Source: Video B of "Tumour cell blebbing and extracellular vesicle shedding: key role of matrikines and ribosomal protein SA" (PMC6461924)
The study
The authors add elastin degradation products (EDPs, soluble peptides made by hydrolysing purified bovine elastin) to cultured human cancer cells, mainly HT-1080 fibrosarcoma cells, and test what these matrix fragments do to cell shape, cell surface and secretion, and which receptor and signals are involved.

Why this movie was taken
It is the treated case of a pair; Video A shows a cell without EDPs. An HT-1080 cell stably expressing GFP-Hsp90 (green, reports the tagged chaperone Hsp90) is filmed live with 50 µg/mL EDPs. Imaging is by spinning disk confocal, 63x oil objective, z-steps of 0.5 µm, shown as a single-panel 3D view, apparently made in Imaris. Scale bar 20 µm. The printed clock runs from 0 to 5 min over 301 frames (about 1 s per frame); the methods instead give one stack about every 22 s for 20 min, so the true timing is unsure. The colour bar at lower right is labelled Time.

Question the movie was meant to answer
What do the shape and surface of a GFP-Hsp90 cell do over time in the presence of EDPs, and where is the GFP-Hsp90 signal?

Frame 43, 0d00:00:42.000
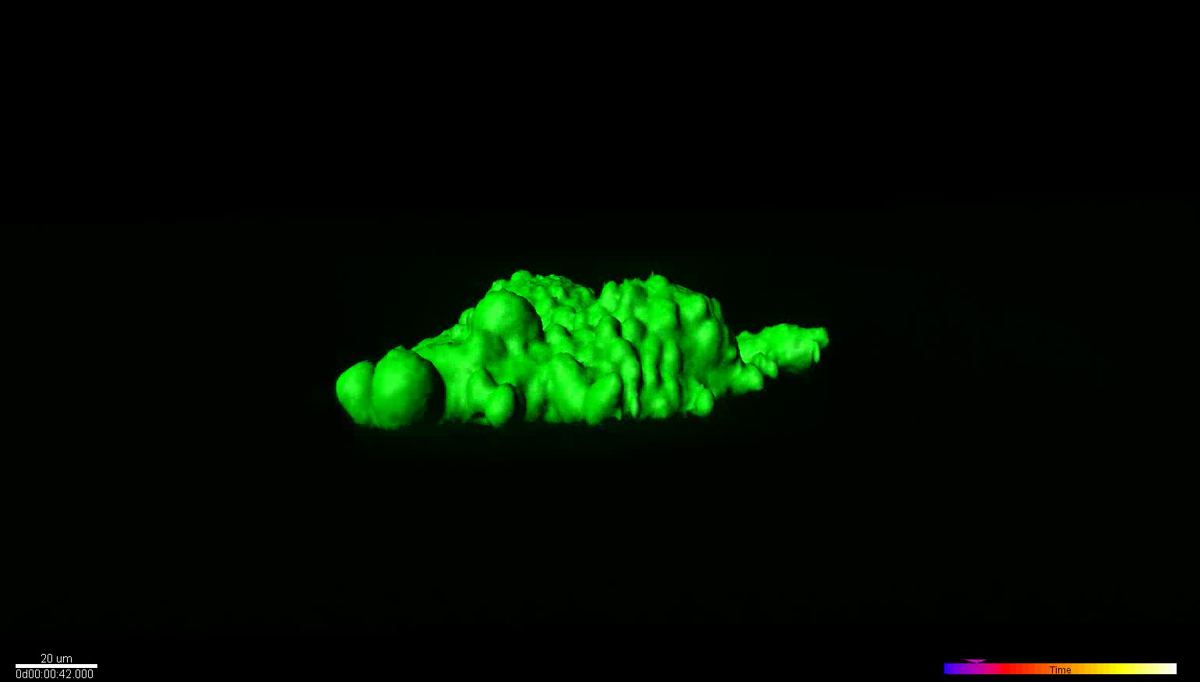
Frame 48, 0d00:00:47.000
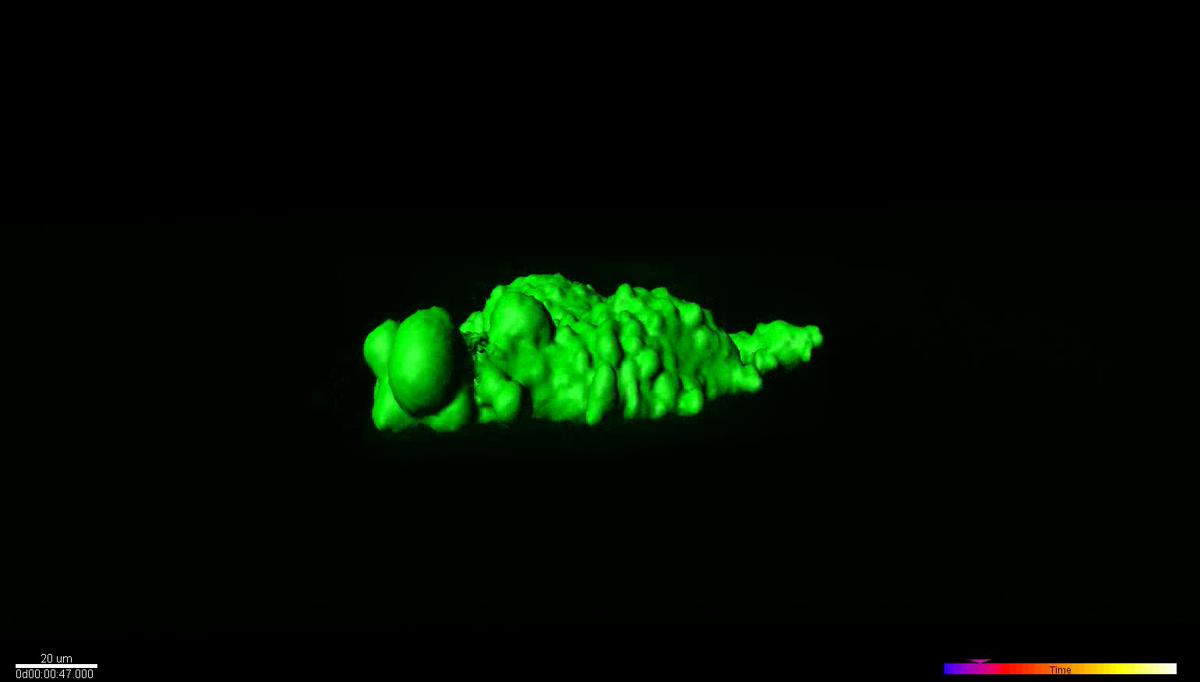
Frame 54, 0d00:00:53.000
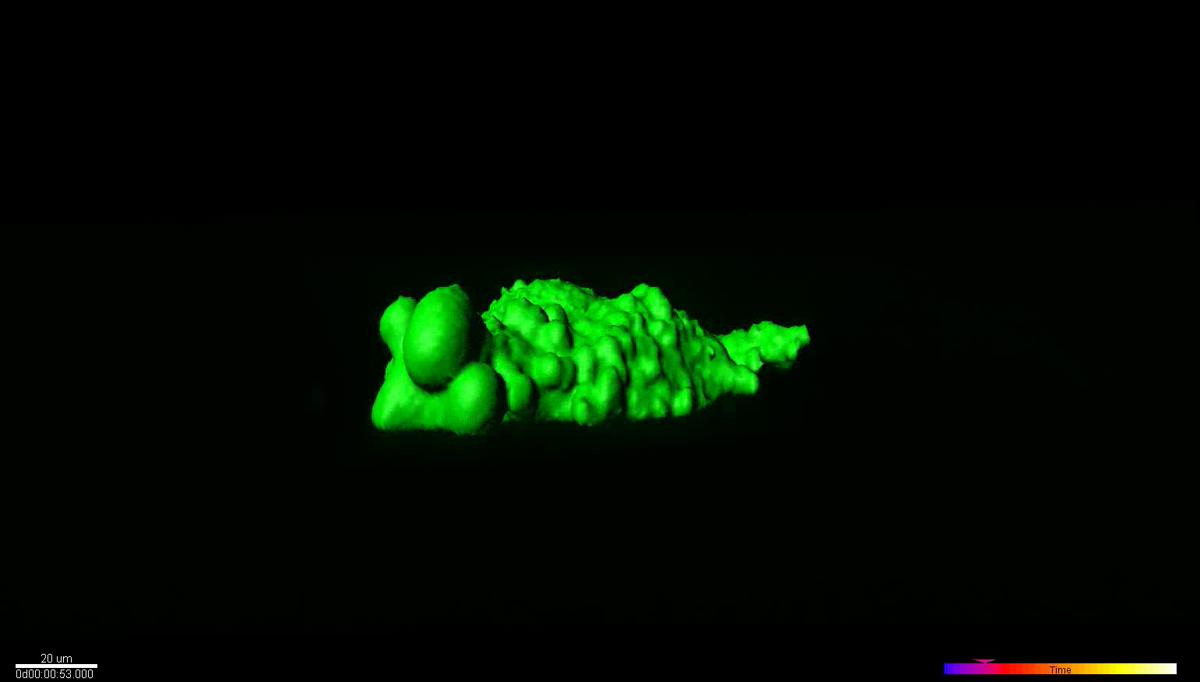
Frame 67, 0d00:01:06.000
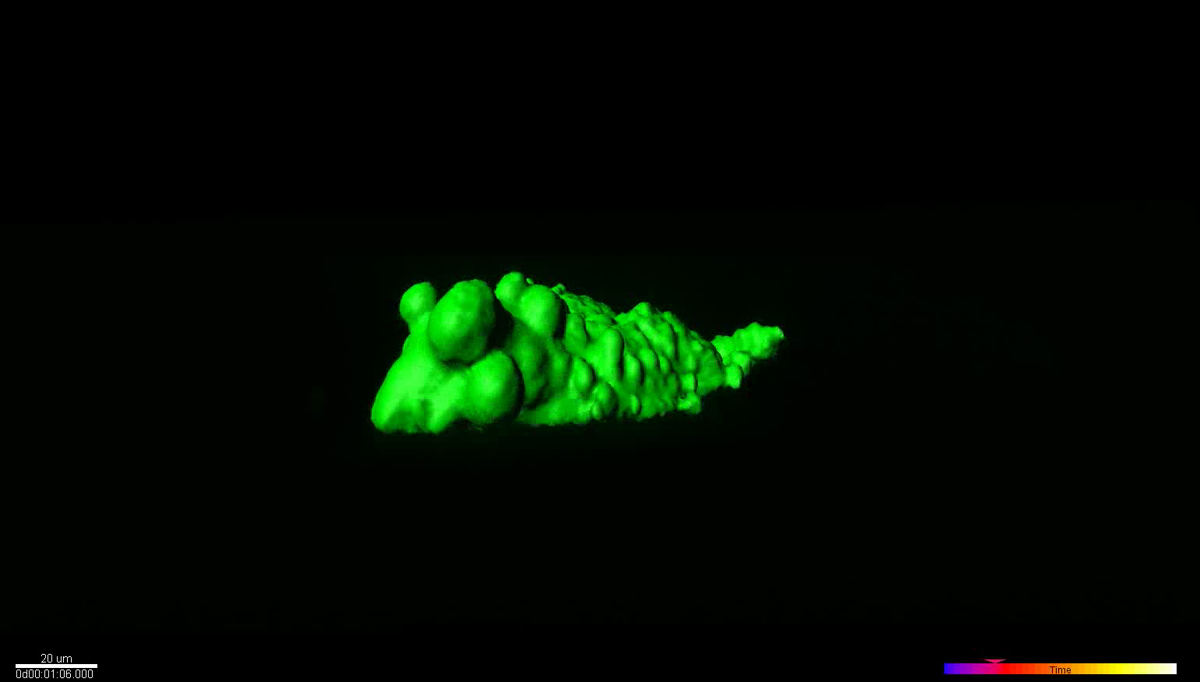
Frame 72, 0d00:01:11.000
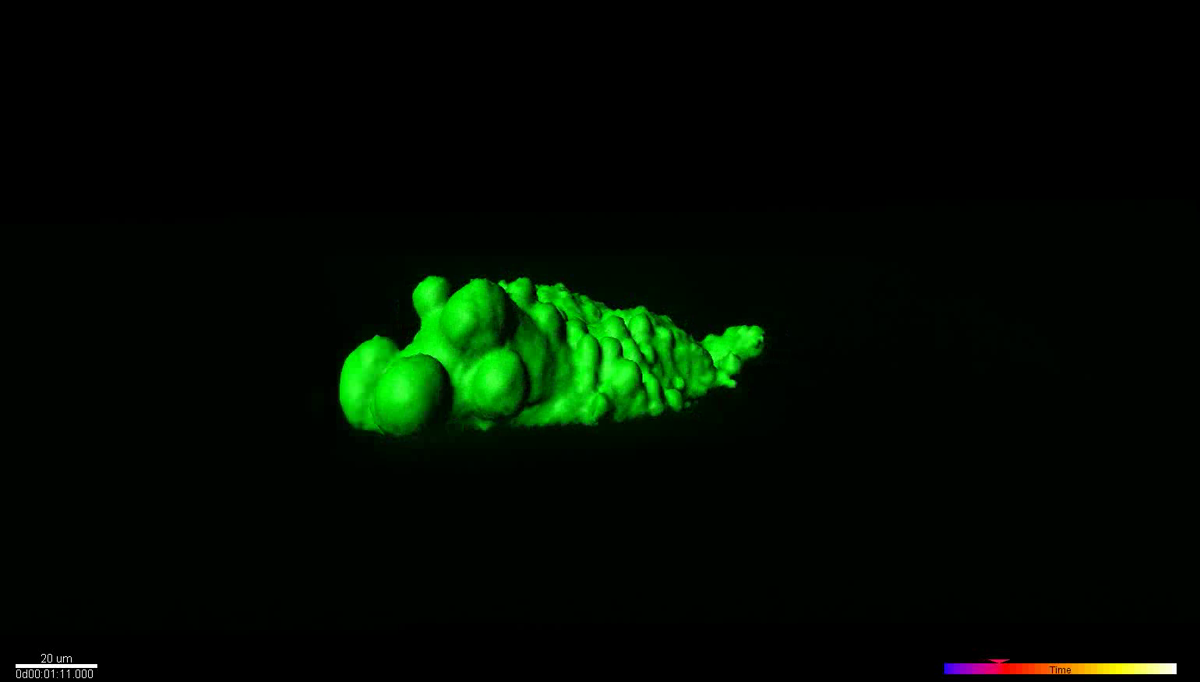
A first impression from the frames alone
Bleb conveyor: inflated blebs travel bodyward as nearly intact bodies over a fixed foot, and new ones open in the recess they leave. Seen: blebs from about 7 to 25 µm wide move up and bodyward by several micrometres to over 10 µm, while the near edge of the foot stays almost fixed (frames 43-54, 156-168, 168-206, 249-299). Many keep their width while moving. The hooked, saddle-joined pair of frames 249-275 even keeps its odd outline. Replacement blebs then appear low on the foot (162, 260, about 284). Established: a bleb is usually described as inflating and retracting where it formed, although cortical flow and travelling blebs are known in other cells. Inference: blebs of very different size share one path, which suggests a moving cortex carries them from a source of weak cortex near the foot. Overhangs and recesses beneath them argue against simple lifting from below. What is unusual is a repeated cycle of birth at one site, rigid transport and resorption at the body in a cell that makes no clear forward progress.

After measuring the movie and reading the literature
Blebs ride a moving cell surface inward
In two neighbouring cancer cells treated with elastin fragments, large surface bubbles slide from the cell's outer end toward its body instead of only shrinking where they formed, and in the cell seen best, fresh bubbles open behind them while the outer edge stays put.

Not tested, stated first: the movie carries no actin, myosin or adhesion marker; the untreated control gave too few surface features; and my patch tracks pooled blebs with the surface between them. Cause and dependence on elastin fragments are therefore open.

What is seen is strong. In 4 of 4 tracked intervals of the main cell, blebs moved 49-97 px bodyward while the foot edge moved 4-7 px. Kymographs show a flat edge through 301 frames and about a dozen new stripes that begin abruptly, slant bodyward and slow at one collar. Patches over the front lobe move bodyward at about 1.0-1.5 px per frame; the median is positive in 49 of 49 windows, is zero at the body and slightly reversed at the tail. From 5 to 23% of front patches disagree. Stripes also cross the smooth lobe at frames 170-240, which favours flow of the whole surface over local inflation and deflation, although a flattening bleb remnant lies partly in that region.

Video 2's lower cell is the same cell from a higher camera (correlation 0.85 at zero lag) and agrees in 21/22, 22/22 and 21/22 windows at its front. It is a second view, not a replicate. Its upper cell is a real second case: inward in 20/23, 19/19 and 17/21 windows at its left end, 11/19 in the middle. So the count is 2 of 2 cells in one recording.

Against the reader: 5 of 5 fitted blebs end smaller (scale 0.6-0.8, by an unstable fit); only the early journey is near rigid. Births are scattered over the lobe. The tail moved 38 px inward early, and body templates drifted 3-22 px with poor matches. Against any link to elastin fragments: the few patches from the untreated control also point inward at one end. Sizes and speeds are insecure because scale bars and clocks conflict.

The best explanation is inward surface flow, perhaps contractile cortex. The movement of shape is shown; the motor is inferred. Swelling below probably helps the fastest rises.

The paper reports that one bleb vanishes as another forms elsewhere, but not transport, in the text and Fig. 1 that I saw; its other figures were not opened. Nearest opened work is cortical flow to the neck of leader blebs in confined melanoma cells. Left as new is whole blebs as passengers on an attached, non-advancing cell: a new case of a known kind. Separate tracking of inter-bleb surface with an actin and myosin label, with and without elastin fragments, would decide it.

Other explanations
1. Serial inflation and deflation (circus-type travelling bleb), about 15%. For: jumps as neighbouring blebs open (156-160). Against: relief on the smooth lobe drifts too at 206-234, when the last large bleb flattens; but that bleb's remnant is partly inside the measured region, so this test is not clean.
2. Push or lift by a lobe swelling below, about 12% alone, probably a contributor. For: a smooth wall grows beneath blebs at 249-268. Against: slow flow continues between swellings.
3. Stage drift or camera rotation, under 2%. Against: fixed edge, converging directions, second view.
4. Whole-cell rolling, about 3%. For: body templates drift down 16-19 px in three of four intervals (poor matches) and the tail shortens. Against: foot edge fixed; body patches have median dy of only 0 to 0.2 px/frame.
5. Render artefact, low. Holes in the surface are probably threshold or stack-edge artefacts (inference). No repeated frames by a check, whose region cut off the lower half of the cell.

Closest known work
Nearest opened: PMC4522647 (passages). A375 melanoma cells confined without adhesion: actin and Eps8 flow from the leader-bleb tip to the myosin-rich neck. Same: flow from a front lobe to a neck. Left as new: whole blebs carried as passengers, on an attached cell whose front does not advance, 2 of 2 cells.
PMC9337749 (passages): review; retrograde flow moves linkers and E-cadherin rearward; no whole blebs in the passages seen.
Not opened, titles and openings only: PMC8253594 (cortical flow in leader blebs), PMC4328143 (stable-bleb cells), PMC10778383 (HT1080 blebbing and vimentin).
Circus or travelling blebs are recalled from older work; the searches did not return it, so prior description cannot be excluded.

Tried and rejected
- Checks used a crop that cut the cell; their edge and area curves are not used.
- Scale fit: unstable, and against rigid transport.
- Control Video A: 35 patches in two bins; 19 at the right end had median -1.33 px/frame, 16 in the next bin -0.33; 3 of 3 windows in each were not rightward, so if anything inward. Too few to conclude, but no support for EDP dependence.
- Video 7: one bleb moved 38 px over 21 frames beside a body that itself reshapes; not counted.
- Video 5 (no EDPs, myosin, 25 frames) is too coarse.
- Absolute speed: clock, Methods and scale bars conflict.

